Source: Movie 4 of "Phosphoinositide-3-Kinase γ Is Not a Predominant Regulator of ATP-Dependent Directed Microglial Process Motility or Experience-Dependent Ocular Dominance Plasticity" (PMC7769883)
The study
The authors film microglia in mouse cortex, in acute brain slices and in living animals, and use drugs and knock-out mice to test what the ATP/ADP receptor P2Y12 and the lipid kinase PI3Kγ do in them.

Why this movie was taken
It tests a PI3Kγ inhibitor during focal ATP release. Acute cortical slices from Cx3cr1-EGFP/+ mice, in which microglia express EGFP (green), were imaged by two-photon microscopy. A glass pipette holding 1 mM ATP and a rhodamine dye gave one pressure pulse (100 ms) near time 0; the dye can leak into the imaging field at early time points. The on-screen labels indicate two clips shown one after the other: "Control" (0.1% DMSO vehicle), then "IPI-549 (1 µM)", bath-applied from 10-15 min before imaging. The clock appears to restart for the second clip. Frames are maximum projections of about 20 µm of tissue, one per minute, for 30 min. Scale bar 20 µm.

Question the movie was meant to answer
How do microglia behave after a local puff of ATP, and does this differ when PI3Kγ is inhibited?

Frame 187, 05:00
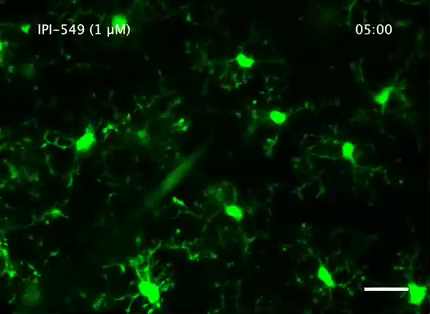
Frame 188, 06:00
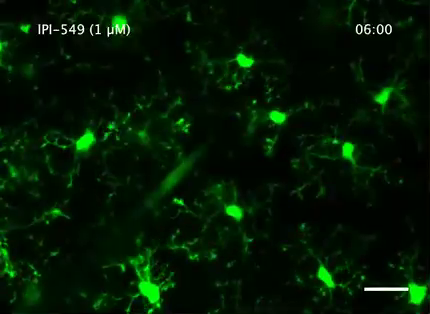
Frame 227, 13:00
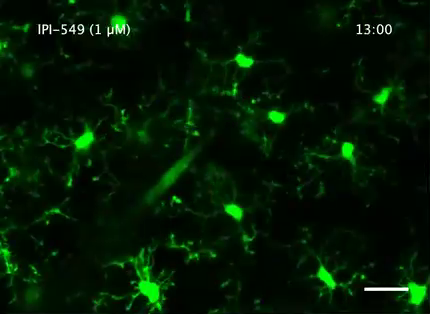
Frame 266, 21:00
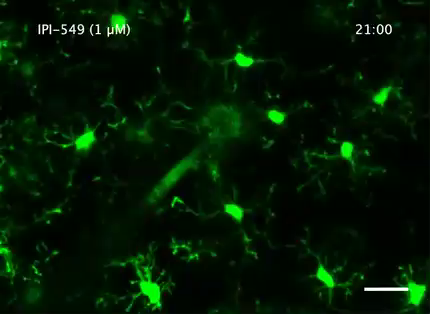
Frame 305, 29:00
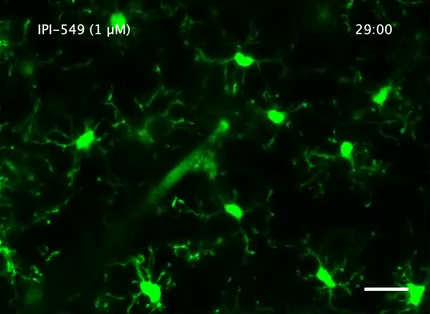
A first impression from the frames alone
Tips from several cells form a shared hollow front that later shrinks roughly concentrically, as if following a moving boundary. Seen: tips from the upper central, central-right, lower central and left sides stop around an empty area at 12-16 min, become a granular ring with a dim centre at 18-20 min, then contract together. Independent processes heading up a simple gradient need not arrive at the same radius at the same time. Inference: the ring could follow a shrinking nucleotide contour, for example a centre where ATP/ADP is saturating, receptors are desensitised, or ATP is not yet converted to ADP. Tip-to-tip signalling is another possibility. The control also passed through a ring, so the inhibitor may have exposed a normal stage by slowing it.

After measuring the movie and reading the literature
Microglial tips close in as a ring
After a puff of ATP, branch tips of several microglia border an empty patch of brain tissue and close in on the pipette tip within minutes; this is the usual response, seen without the drug and already measured by others, and the movie does not show that the tips follow a shrinking chemical boundary.

When microglia sense ATP they push fine branches toward it. The first reader saw, in the PI3Kγ-inhibitor clip, tips of several cells pausing around an empty patch, forming a hollow ring and shrinking together, and suggested that they follow a moving nucleotide boundary. The tests that idea needs, a nucleotide sensor and fast 3D tip tracking, cannot be run on this movie.

The ring itself is real. Tips from several cells border a dark patch, become a granular ring at about 18-21 min, and collapse into one spot. The median inner edge moved from 19 um at 4 min to 13.5 um at 12 min and zero at 20 min, and 9 of 11 scoreable sectors brightened in inward order, against at most 6 after time-shuffling.

Several measurements go against the rest of the description. The front slows in places but does not stop. At 12 min sector edges lay 6.5 to 23 um from the final point. Measuring from the hole's own centre did not help: spread still grew before closure, and only 1 of 4 clips tested, Movie 5 control, had a clearly circular hole. Arrival times tightened by 12 um in the inhibitor clip but not in three ATP controls.

It is also a normal stage. Of 8 ATP clips with P2Y12 and without pan-PI3K block, 2 show a near-closed ring, 4 a broken ring or arcs, and 2 no clear hollow; all 8 converge. The P2Y12-knock-out clip does not (occupancy 0.04), nor does wortmannin (0.16). Elinogrel scored 0.50, probably from shank signal, so that number is not support. Closure came at about 10 min in control and 20-21 min with IPI-549, one slice each, so a drug delay is not shown; the group curves in Fig 4J lie close together.

A freely spreading puff is a poor candidate boundary: it would need diffusion about a thousand times slower than expected (the expected value is established knowledge). A leaking pipette or local breakdown could sustain one. Late steepening of the front fits that, but also fits steeper gradients near the source or crowding. The simplest account, which is inference, is that tips starting around an empty territory and heading for one point outline a closing hole.

The source names a converging ring for laser injury and shows ring-like stages in Fig 1; Fig 6B shows a stalled ring without P2Y12 after laser injury in vivo, so I claim P2Y12 dependence only for convergence after ATP in slices. PMC6916289 already measures the shrinking clear area around an ADP pipette and its genotype delay. The observation is ordinary; the boundary idea stays untested, at about 6%.

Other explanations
1. Tips track a shrinking nucleotide contour held up by leak or hydrolysis: about 6%. For: closing front, late steepening. Against: unequal radii from either centre in 3 of 4 clips tested, no tightening of timing by 12 um in 3 ATP controls. The needed sensor test is missing. A freely diffusing single puff is unlikely: a contour at 15 um at 12 min that closes at 21 min needs D of about 0.1 um2/s; at 100 um2/s (order of magnitude in tissue, established knowledge) it would lie near 490 um.
2. Tip-to-tip attraction, adhesion or secondary ATP release: about 10%. For: tips merge into bright arcs in Movie 5 control. Against: crowding in a small space forces merging; not tested.
3. Projection or display artefact: under 5%. Repeats in other clips; early dye haze is gone by then; a hole in a maximum projection must be dark through the slab. True 3D shape untested.
4. Ring specific to IPI-549: rejected, controls show it.
Remaining few per cent: other causes.

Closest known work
Nearest: PMC6916289 (opened). Hippocampal slices with a 1 mM ADP pipette or laser ablation; measures the 'clear area' inside the converging process front and front distance in 32 sectors; full convergence about 15 min with the pipette; P2Y13 KO delayed it by 46%. Same: closing empty area bounded by many tips, delay by genotype. Different: ADP, hippocampus, no PI3Kγ block. Left as new: only a description of an irregular hole under IPI-549 in one slice, and the untested boundary idea.
PMC5783715 (opened): same front and clear-area method, convergence on an ATP pipette and laser damage; tests THIK-1.
PMC7769883 (source, opened): names a converging ring for laser injury.
PMC7798195 (opened): the passages returned did not describe a ring; its abstract reports that depolarisation slows chemotaxis.
PMC4794234 (not opened; abstract): self-generated gradients in migrating cells; a conceptual lead.

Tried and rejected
Ridge tracking: endpoint forced to the centre, so 'late faster than early' is partly built in; discarded. Fixed-threshold edge: contaminated by static structures; replaced by static-subtracted edges, which are still mostly unscoreable in the dim main control and contaminated by the shank in PI3Kγ KO. Peak-time test: P2Y12-KO and wortmannin clips gave only 1-2 scoreable sectors, so weak numeric nulls; 8-um timing contaminated. Free-centre disc: did not rescue a circular front in 3 of 4 clips; after closure its values are meaningless because it finds neighbouring empty space. Occupancy: separates P2Y12 KO and wortmannin, but not elinogrel. Free diffusion of one puff: rejected on timescale.

